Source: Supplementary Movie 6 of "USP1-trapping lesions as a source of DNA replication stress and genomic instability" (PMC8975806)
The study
USP1 removes ubiquitin from proteins such as PCNA and can also cut itself (autocleavage). The authors compare normal USP1 with mutants, using DNA fibre assays, sequencing and single-molecule imaging in human cells, to learn what autocleavage does during replication.

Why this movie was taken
It is one of three matching live-cell movies of U2OS cells stably expressing HaloTag-USP1: wild type (Movie 4), catalytically inactive C90S (Movie 5) and, here, GG/AA, which keeps deubiquitinase activity but cannot cut itself. A small fraction of the USP1 is labelled with the far-red dye JF646; brighter colours presumably mean more signal. Cells also carry Cerulean-PCNA to select S-phase nuclei, but only one panel is shown here. The white outline is unlabelled, presumably the nucleus. Recorded at 30 ms per frame for 1000 frames; the 250 frames here probably each average four (about 0.12 s). Printed clock 00:00 to 00:29, read as seconds. Scale bar length not stated. Spots can vanish by diffusing away or by photobleaching.

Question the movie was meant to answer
How do individual GG/AA USP1 molecules behave in the nucleus, and how long do they stay in one place?

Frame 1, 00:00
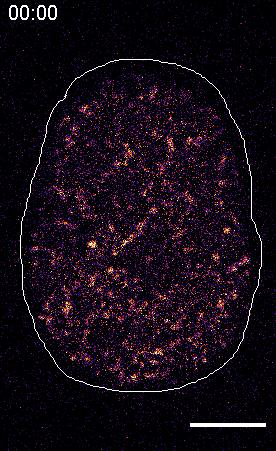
USP1, working with its partner UAF1, strips ubiquitin from chromatin proteins in the nucleus of this human U2OS cell. From other work, its best-known substrates are PCNA, the sliding clamp that holds polymerases on replicating DNA, and FANCD2. Ubiquitin on PCNA recruits damage-tolerant polymerases, so USP1 must find the clamp, cut the ubiquitin off and let go. USP1 can also cut itself after a Gly-Gly motif, which is known to limit its levels and activity. The GG/AA mutant keeps the protease but blocks that cut, so the experiment probes whether USP1 that cannot cleave itself still moves on or stays on chromatin, probably at replication sites.

At the start, labelled GG/AA USP1 is largely confined to the presumed nucleus and spread through most of it, with little signal outside. Much of it forms a grainy haze, as expected of molecules that diffuse during the exposure. A few compact spots, the clearest left of centre, suggest molecules held nearly still for about 0.1 s, probably on chromatin. A streak near the centre could be one molecule in motion or several neighbours in a row. Without the PCNA panel, no spot can be assigned to a fork, and one frame cannot give dwell times.

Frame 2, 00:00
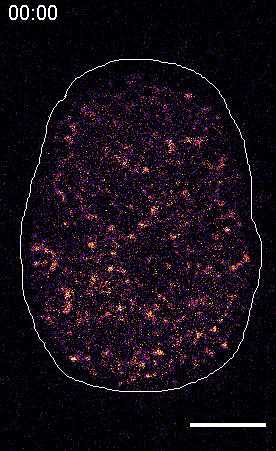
GG/AA USP1 now separates into at least two behaviours within less than a second: some molecules stay put while most of the population keeps rearranging. The compact spot left of centre is still in place, though weaker, and spots near the right edge and just below the centre-left also reappear where they were. Free diffusion would normally carry a protein this size well away between exposures, so these molecules are probably held on chromatin, perhaps through ubiquitinated PCNA or by DNA binding of USP1–UAF1.

Elsewhere the grainy haze has changed pattern, and new compact spots appear in the lower nucleus. These could be molecules that have just bound, or ones that have moved into focus. The central streak has broken up, leaving a few separate spots along its line, so one moving molecule and several neighbours both remain possible. The weakening spot may reflect fewer photons or slight defocus, so it does not yet show release.

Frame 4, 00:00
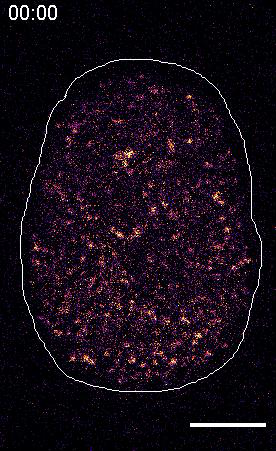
Individual GG/AA USP1 molecules show a wide range of residence times even over this quarter of a second. The molecule left of centre, one near the right side and one in the lower-middle nucleus keep their positions throughout. The left-of-centre one has dimmed without leaving, so it has now probably been bound for several tenths of a second, though one molecule replacing another at the same site would look the same.

Other molecules are briefer: a compact spot in the central nucleus appears and is gone about 0.1 s later. That fits a short contact with chromatin followed by diffusion away, but bleaching or leaving focus is equally possible.

In the upper nucleus, signal gathers into an irregular patch larger than a single spot. It may be several USP1 molecules close together or one moving within a confined space. Without PCNA, neither kind of stay can be tied to replication.

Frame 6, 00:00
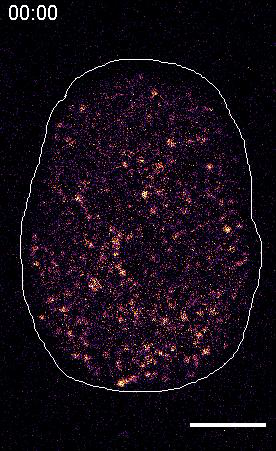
GG/AA USP1 continues to exchange quickly over this next quarter-second, while a minority of molecules hold their places. A spot in the upper right nucleus and another in the lower right persist throughout. A third, at the right side, also stays and brightens, so these are probably chromatin-bound molecules.

Most of the irregular patch in the upper nucleus breaks into scattered weaker spots, but one compact spot at its lower edge stays where it was. The patch was thus probably several molecules close together, of which one remained bound while the others dispersed, bleached or left focus.

Left of centre, a site that was already occupied brightens and then gains a second spot just below it, so the cluster looks like two neighbouring molecules. At the lower nuclear edge a compact spot strengthens and gains a short tail, which could be a moving molecule or a neighbour.

A row of spots borders a dimmer central region, possibly a nucleolus that holds less USP1, though no marker confirms this.

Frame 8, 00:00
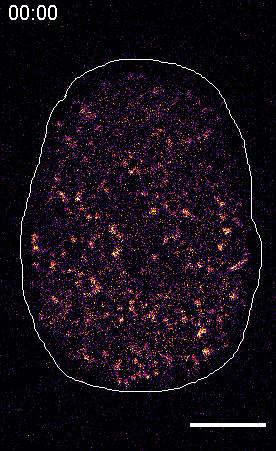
GG/AA USP1 molecules that looked bound earlier now part ways, some holding on and others being lost. The lower-right and right-side molecules keep their positions, as does one in the left nucleus. The right-side site has held signal in every exposure since the start, so it has probably been occupied for about 0.9 s. The upper-right spot fades to near background, and the one at the lower nuclear edge loses its tail, then most of its signal. Release, bleaching or defocus could explain either loss.

Near the right nuclear edge, signal draws out into a narrow streak that keeps its place and direction over successive exposures. Free diffusion would rarely retrace one line, so this may be USP1 moving within a confined space, or neighbouring molecules. In the cluster left of centre, one position stays occupied while a neighbour just below disappears and returns, so its changing shape probably reflects two separate contacts.

The central region remains relatively poor in USP1 while its surroundings rearrange, which modestly supports a nucleolus. Without PCNA, none of these stays can be linked to forks.

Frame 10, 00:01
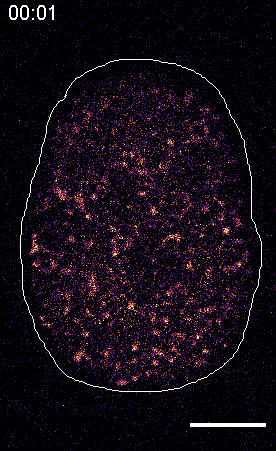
GG/AA USP1 keeps turning over at most sites as the clock reaches 1 s, but a few molecules outlast their neighbours. The right-side molecule stays compact in one place and has now probably been bound for about 1.1 s. A spot in the lower-middle nucleus also holds and sharpens, and signal at the lower nuclear edge recovers at its earlier position.

In the lower right, a bright spot spreads into a short diagonal string for one exposure. The outer part of the string is then lost, while the original site stays occupied at lower brightness. That fits a second USP1 molecule passing close to a bound one better than the bound one leaving. The spot just below it stays but dims.

The two neighbouring sites in the left nucleus both brighten and then weaken without being vacated, so both contacts probably continue. The streak near the right edge shortens and breaks up, weakening the earlier case for movement along a confined track. The central region still holds little USP1, with signal along its borders.

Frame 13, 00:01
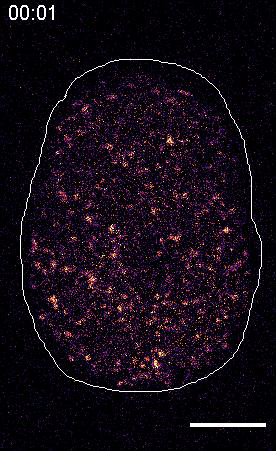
A small set of GG/AA USP1 molecules keeps its sites while the rest of the pool exchanges. The right-side molecule dims briefly but does not move, so its site has now probably been occupied for about 1.5 s. Another in the upper nucleus, right of the midline, also holds through fluctuating brightness. Such dips that recover at one position warn that a single dim exposure is not release.

Near the lower nuclear edge, two neighbouring sites that already carried weak signal brighten together. The lower one stays bright for about a quarter-second, while its partner fades to near background and then returns close by. That could be unbinding and recapture, a different USP1 molecule arriving, or defocus. A compact spot in the lower-middle nucleus, by contrast, is lost within about 0.1 s.

In the lower-left nucleus, an elongated patch changes shape without dispersing, suggesting locally confined USP1 or neighbouring molecules. The central region remains poor in USP1, but whether any stay marks replication is unresolved.

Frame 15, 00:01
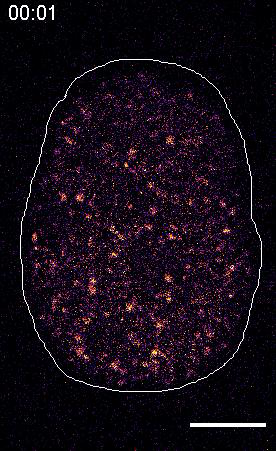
GG/AA USP1 keeps a few long-held sites while shorter stays end around them. The right-side molecule remains in place but dims at the end, extending its probable stay to about 1.7 s, and the upper-nuclear one right of the midline recovers from another dip. Two molecules along the left border of the USP1-poor region also hold. Beside the upper one, signal extends into a short diagonal string in the last exposure, but its own site stays occupied, so a neighbouring or passing molecule is more likely than release.

At the lower nuclear edge, the lower member of the pair dims first. The upper one holds, then reappears broader and displaced sideways, which suggests local movement or replacement by another USP1 molecule rather than continuous tight binding. The elongated lower-left patch weakens stepwise.

Two neighbours in the left nucleus, one of them faint before, stand out near their earlier positions, and a spot in the lower-middle nucleus appears and persists, perhaps a new chromatin contact. Brief contacts thus continue without autocleavage, but bleaching and defocus prevent treating every loss as release.

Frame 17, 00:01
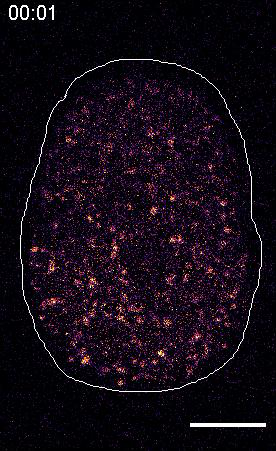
GG/AA USP1 keeps sampling chromatin on several timescales, with a few molecules holding their places while neighbours are lost within one or two exposures. The upper-nuclear molecule right of the midline stays at its site but weakens, and one in the upper left also persists. A central molecule, faint before, sharpens without moving, so it was probably already bound and is simply better detected now.

Of the two neighbours in the left nucleus, one dims first while the other holds for another exposure, then both fall to near background. In the lower-middle nucleus one compact molecule disappears within about 0.1 s. Staggered losses suit independent contacts ending, though bleaching or defocus would look similar.

Near the lower nuclear edge, a bright spot weakens sharply, then compact signal returns slightly to one side, suggesting local rebinding or a new arrival. Left of the USP1-poor region, signal spreads into a string along the border while the brightest site in it keeps nearly constant strength. The string therefore probably adds neighbouring molecules to one that remains bound.

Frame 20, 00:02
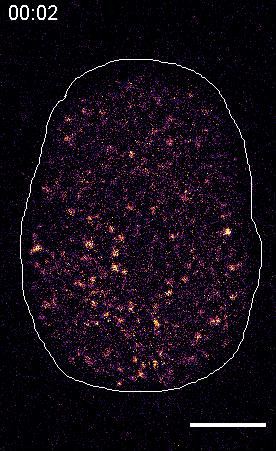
Several GG/AA USP1 molecules hold their sites as the clock reaches 2 s, while shorter stays end around them. One at the left nuclear edge, one on the right side and one in the lower-right nucleus keep their positions throughout. The first two brighten and the third fluctuates without moving, so all three are probably chromatin-bound through varying photon counts.

At the lower left border of the USP1-poor region, a new spot appears and stays for two exposures beside an inner one that was already present and strengthens. Others sharpen above them, so several molecules sit at neighbouring sites here. The region itself stays poor in USP1.

Right of centre, a close pair separates clearly, then nearly vanishes within about 0.1 s, with only weak signal returning. Near the lower nuclear edge, one molecule strengthens and then holds its place for three exposures, while a neighbour just above it switches between bright and dim. A steady contact and briefer ones thus occur side by side. Bleaching and defocus still limit what each loss means.

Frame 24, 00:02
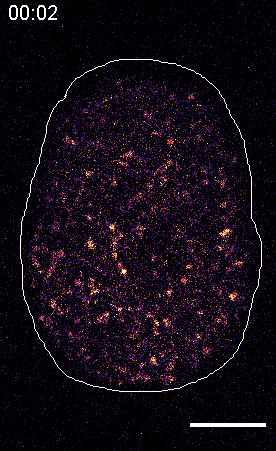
GG/AA USP1 again splits into held and lost molecules over about half a second, most clearly beside the USP1-poor region. At its lower left border, two neighbours first overlap. The outer one is then lost, while the inner, faint at first, becomes compact and stays put, so it is probably chromatin-bound. Weaker signal persists along the border above it, which supports several molecules at neighbouring sites rather than one travelling along a track.

The right-side molecule broadens sideways without leaving, perhaps through local chromatin motion or a close neighbour. Others in the upper nucleus right of the midline and in the lower right also keep their sites and end brighter. One in the left nucleus nearly fades, then recovers at the same position, so it may never have unbound, though replacement is possible.

The molecule at the left nuclear edge instead weakens to near background, through release, bleaching or defocus. In the lower-middle nucleus, signal splits, fades and returns nearby, fitting rebinding or new arrivals.

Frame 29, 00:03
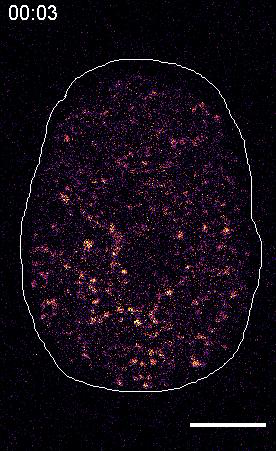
GG/AA USP1 keeps some of its most durable contacts around the USP1-poor region. The inner molecule at its lower left border holds one position throughout, dimming late. Another at its lower right border holds too, briefly drawing out before becoming compact again, so both have probably been chromatin-bound for at least 0.6 s. Along the left border, the signal between sites loosens and returns, but two compact sites on that line stay occupied in every exposure, so steady contacts lie within the changing string.

The right-side site is still occupied after dips that never reach background. If this is one molecule, its stay is now about 3.4 s, though replacement within an exposure cannot be excluded.

Near the lower nuclear edge, one molecule stays bright for about half a second, then dims in place as weaker spots show around it. To its right, a new stay begins and survives a one-exposure dip. The lower-right molecule dims, and the upper-nuclear one right of the midline fades to weak signal, through release, bleaching or defocus. Without autocleavage, USP1 thus still makes contacts of very different lengths.

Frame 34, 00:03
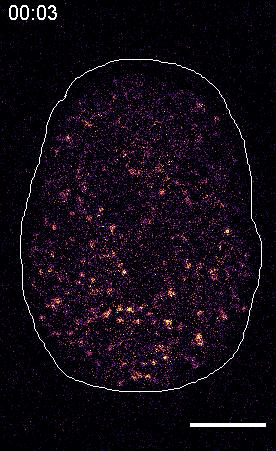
GG/AA USP1 again makes its steadiest contacts beside the USP1-poor region. The inner molecule at the lower left border stays compact at one position in every exposure, so it has probably been chromatin-bound for more than a second. Higher on that border another site dims, then brightens in place. The lower right border site also stays occupied, but its signal shifts slightly while a neighbour appears beside it for two exposures and is lost, so one continuous stay is less certain there.

The right-side site survives another dip; a single occupant would now have stayed about 4 s.

Elsewhere turnover is faster. A bright molecule in the left nucleus fades within about 0.2 s, while one near the lower nuclear edge appears and holds for three exposures before being lost. The lower-right edge molecule fades as new signal appears a short distance inward, either relocation or another USP1 arriving. Bleaching or defocus could also explain these losses.

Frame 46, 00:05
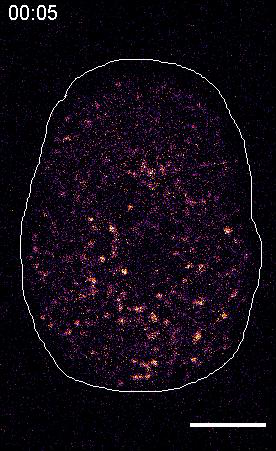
GG/AA USP1 keeps a surprisingly durable set of sites occupied for another 1.4 s or so while much of the pool exchanges. The inner molecule at the lower left border of the USP1-poor region stays compact and fixed, so its probable chromatin-bound stay now exceeds 2 s. The right-side site stays bright throughout, about 5.4 s from the start if one molecule is responsible. Higher on the left border, one molecule holds strongly and another below it also keeps its site. Signal between those two stretches into a streak and loosens again, which fits a mobile or briefly bound neighbour.

The left-nuclear site stays occupied through changes in brightness, and the lower-right site recovers in place after dimming. By contrast, the lower right border site weakens unevenly to near background by the end. A bright molecule in the left nucleus near its edge drops sharply within about 0.25 s, through release, bleaching or defocus.

Long stays are thus compatible with blocked autocleavage, but only comparison with wild type could show that the mutation lengthens them.

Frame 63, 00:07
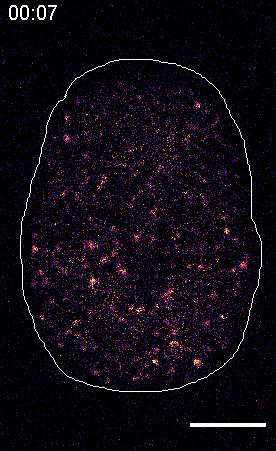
GG/AA USP1 holds a handful of sites through these 2 s, while contacts between them come and go. The right-side site remains occupied despite fluctuating, a stay of about 7.5 s if one molecule is responsible. The left-nuclear molecule also keeps its place, and one at the lower-left nuclear edge stays fixed for more than a second before dimming.

Near the lower-right edge, one molecule's compact signal stretches sideways, then becomes compact again where it was and persists. That suggests a brief local excursion with recapture, or a second USP1 passing by. Just above it, a bright molecule is lost early. A patch at the lower nuclear edge flickers, elongates and disappears, while a compact neighbour holds its site from start to finish.

The inner molecule beside the USP1-poor region drops to roughly half its brightness within the first half-second, then stays at that level without being vacated. Loss of one of two labelled molecules sharing the site would fit, as would a shift in focus; either way, a contact there outlasts the change.

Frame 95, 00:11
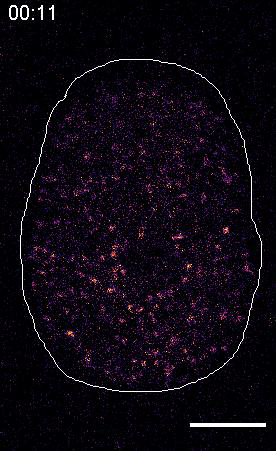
GG/AA USP1 holds many sites through these 4 s, several of them beside the USP1-poor region. A molecule at the region's right border fluctuates but is present at every moment, and it strengthens late, so it is probably chromatin-bound for the whole interval. The inner lower-left border site is likewise never vacated. Two sites along the lower border also keep their positions as their brightness varies. These are better read as long contacts, perhaps with perinucleolar chromatin, than as repeated visits.

The upper-left molecule keeps its site for nearly the whole interval, then fades at the end. The lower-right edge molecule stays bright for over a second, then drops to about a third of its brightness and persists weakly. In the left nucleus, one site falls to near background for roughly 0.7 s and then regains its former brightness, the clearest candidate for rebinding or replacement, though dye flicker or defocus could mimic it. The right-side site never loses its signal and has now been occupied for about 11 s.

The haze and brightest spots are weaker at the end, which may reflect bleaching, so late losses are weak evidence of unbinding.

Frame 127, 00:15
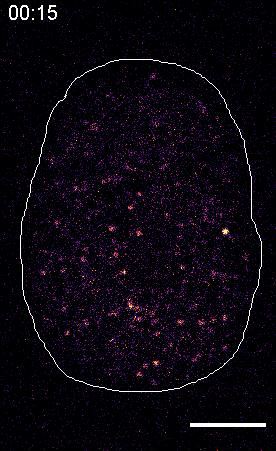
GG/AA USP1 now holds several sites for all of these 4 s while other contacts turn over. The right-side site stays fixed and roughly doubles in brightness, probably through better focus or a second labelled molecule nearby. Its signal has never fallen to background, so this site has been continuously occupied for about 15 s, although one molecule cannot be proved. Near the lower nuclear edge, one molecule brightens early and then keeps its position for more than 3 s, with a weaker neighbour close by.

To the right of that site, a compact spot gives way to a diagonal streak, then is lost, suggesting a molecule leaving its site or another passing nearby.

Around the USP1-poor region, the inner lower-left site stays occupied. The right border molecule, held for about 11 s, fades away near 12.6 s, by release, bleaching or defocus. Along the lower border, two adjacent sites are mostly occupied together, until one weakens at the end as the other strengthens.

The diffuse haze has thinned, probably through bleaching, making bound molecules stand out without proving that a larger fraction is bound.

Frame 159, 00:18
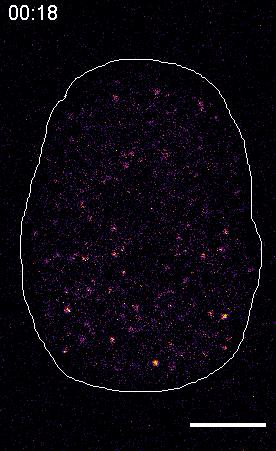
GG/AA USP1 shows its most convincing long stay yet at the lower nuclear edge, where one molecule remains compact and fixed in every exposure. Together with the previous interval, it has kept this brighter level for more than 7 s and is probably chromatin-bound. The inner lower-left site beside the USP1-poor region also stays occupied throughout, though more weakly.

The right-side site loses about half its signal between two exposures at about 15.8 s. It then settles within about 2 s near a third of the earlier level, without being vacated. Bleaching or release of one labelled molecule while another stays bound would fit an abrupt partial loss; a focus change could contribute.

Along the lower border, USP1 signal brightens strongly near 16 s, then weakens. In the lower right, two sites near the nuclear edge remain occupied, and a third molecule appears beside them in a single exposure at about 16.3 s and then stays put, a clear new arrival and probably a new chromatin contact. USP1 that cannot cleave itself therefore still combines multi-second stays with turnover, but this movie alone cannot show whether the mutation lengthens them.

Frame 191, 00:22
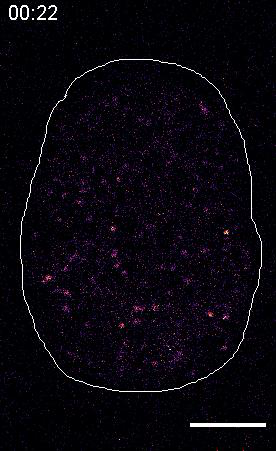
GG/AA USP1 remains at a few fixed sites, although the brightest long-held spot weakens early. The molecule at the lower nuclear edge drops to less than half between two exposures at about 19.4 s, yet signal stays at that position through the rest of the interval. Loss of one of two labelled molecules, or a shift in focus, would explain that better than a vacated site. The right-side site also stays occupied at its lower level and brightens slightly at the end, perhaps through refocusing.

New contacts begin beside and below the USP1-poor region. One molecule settles below it at about 19.6 s, holds for about 2.5 s and is lost. Another arrives next to the inner lower-left site near 22 s, brightens and then dims. In the left nucleus, two neighbours settle by about 20 s; one is lost after about 1.5 s, while the other keeps its place to the end. Three molecules in the lower right stay at unchanged positions. Staggered arrivals and losses fit independent contacts, but bleaching or defocus remains possible for each loss.

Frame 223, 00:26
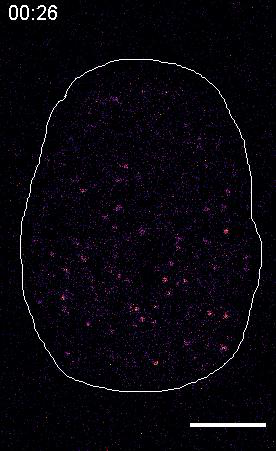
GG/AA USP1 keeps its most persistent contacts in the lower half of the nucleus, but one of the longest ends in these 4 s. The inner molecule at the lower left border of the USP1-poor region vanishes between two exposures at about 24 s and does not return, after its site had been occupied for more than 20 s. One abrupt loss to background is what a single bleaching or release event would look like. Its neighbour on that border follows at about 25 s, and the left-edge molecule is lost by 24.5 s.

The right-side site and three lower-right molecules stay in place, as does the lower nuclear edge site through modest changes in brightness. In the left nucleus, two neighbours settle and hold for most of the interval.

Along the lower border of the USP1-poor region, the upper site stays occupied while a second molecule arrives just below it within an exposure or two, at about 24.6 s, and persists. In the lower left, one spot brightens strongly around 25.5 s, then continues more weakly, perhaps two molecules briefly overlapping.

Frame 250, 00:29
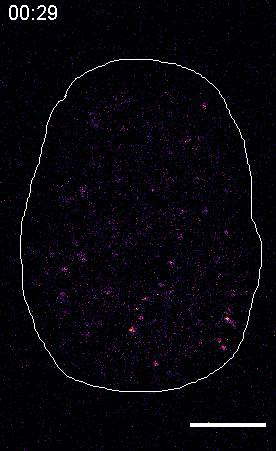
GG/AA USP1 ends the movie still mixing multi-second stays with new arrivals and losses, most clearly below the USP1-poor region. The two neighbours along its lower border stay put until about 28 s, then the upper one fades while the lower persists. A third molecule settles just below them within a single exposure at about 27.9 s and remains compact to the end, probably a new chromatin contact. Because it appears before the upper neighbour fades, it is more likely a separate molecule than a relocated one.

On the right border of the region, occupied sites brighten near 28 s and then weaken in place, and one is lost by the end. The lower nuclear edge and right-side sites remain occupied throughout, so the right-side position has now held USP1 signal for all 30 s. A long-held molecule at the lower-left edge is lost abruptly near 29 s, and another spot in the left nucleus lasts only about 0.4 s.

Blocking autocleavage therefore does not abolish turnover. Whether it lengthens binding, or whether these stays mark replication, requires the wild-type and PCNA comparisons.

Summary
USP1 with UAF1 removes ubiquitin from chromatin proteins such as PCNA, so it must find its targets, act and leave. GG/AA USP1 keeps this protease activity but cannot cut itself (PMC4326527). In this nucleus it behaved as at least two populations throughout. Much of it formed a changing haze, as expected of diffusing molecules, while a minority sat as compact spots, probably chromatin-bound. Many spots lasted only 0.1 to 0.5 s. Others held far longer: a right-side site carried signal in every exposure for all 30 s, an inner site beside a USP1-poor region for about 22 s (until 00:24), another at that region's right border for about 11 s, and a site at the lower nuclear edge almost throughout. Several changed in abrupt steps: the right-side site fell by half at about 00:15.8, the lower-edge site by more than half at 00:19, and the inner site to nothing at 00:24. New molecules also arrived within an exposure or two and stayed (about 00:16, 00:24 and 00:28). The nuclear signal fell to roughly a fifth by 00:29, probably largely through bleaching.

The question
This movie answers partly. GG/AA USP1 mixes mobility with binding from about 0.1 s to more than 20 s at one site. The frames at 00:00 to 00:02 show the changing haze beside held spots; 00:11 to 00:19 and the single-step loss at 00:24 show the clearest long stays. Blocking autocleavage therefore does not prevent binding or abolish turnover. An occupied site is not always one molecule, since replacement within an exposure is invisible, and each loss may be bleaching or defocus. In another study of U2OS cells, JF646-labelled histone H2B faded with a half-life of 7.7 s under its own imaging conditions (PMC10319438), so bleaching can dominate on this timescale. The matching wild-type and C90S movies also contain sites held for more than 10 s, so such stays are not peculiar to GG/AA; with one cell each and different labelling densities, they cannot rank the three. Almost no spots appear in the nucleus of the mock-transfected control, so unbound dye is an unlikely source. Without the PCNA panel, no stay can be assigned to replication.

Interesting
First, partial stepwise drops at the right-side and lower-edge sites suggest two or more labelled USP1 molecules at one spot, perhaps a multi-molecule assembly such as a repair or replication focus. Confidence is moderate, because a focus shift also dims a spot. Counting bleaching steps in fixed cells, and two-colour sparse labelling, would test it.

Second, USP1 is depleted in two regions, to roughly half to two-thirds of its surroundings, and a thin strip of signal runs between them, where the streak at 00:00 lay. They could be nucleoli. Long-held molecules do sit at their borders, but held sites there are no denser than elsewhere in the lower nucleus, so a special affinity for perinucleolar chromatin is not shown. A nucleolar marker would settle the identity.

Third, spots are about two and a half times as numerous in the lower half of the nucleus from the start to 00:29, while the haze is only about a quarter to a third brighter there. Replication or damage domains could hold USP1 longer, but uneven focus is equally likely. Confidence is low. PCNA and γH2AX maps, a z-stack, and a histone-Halo control would separate these.

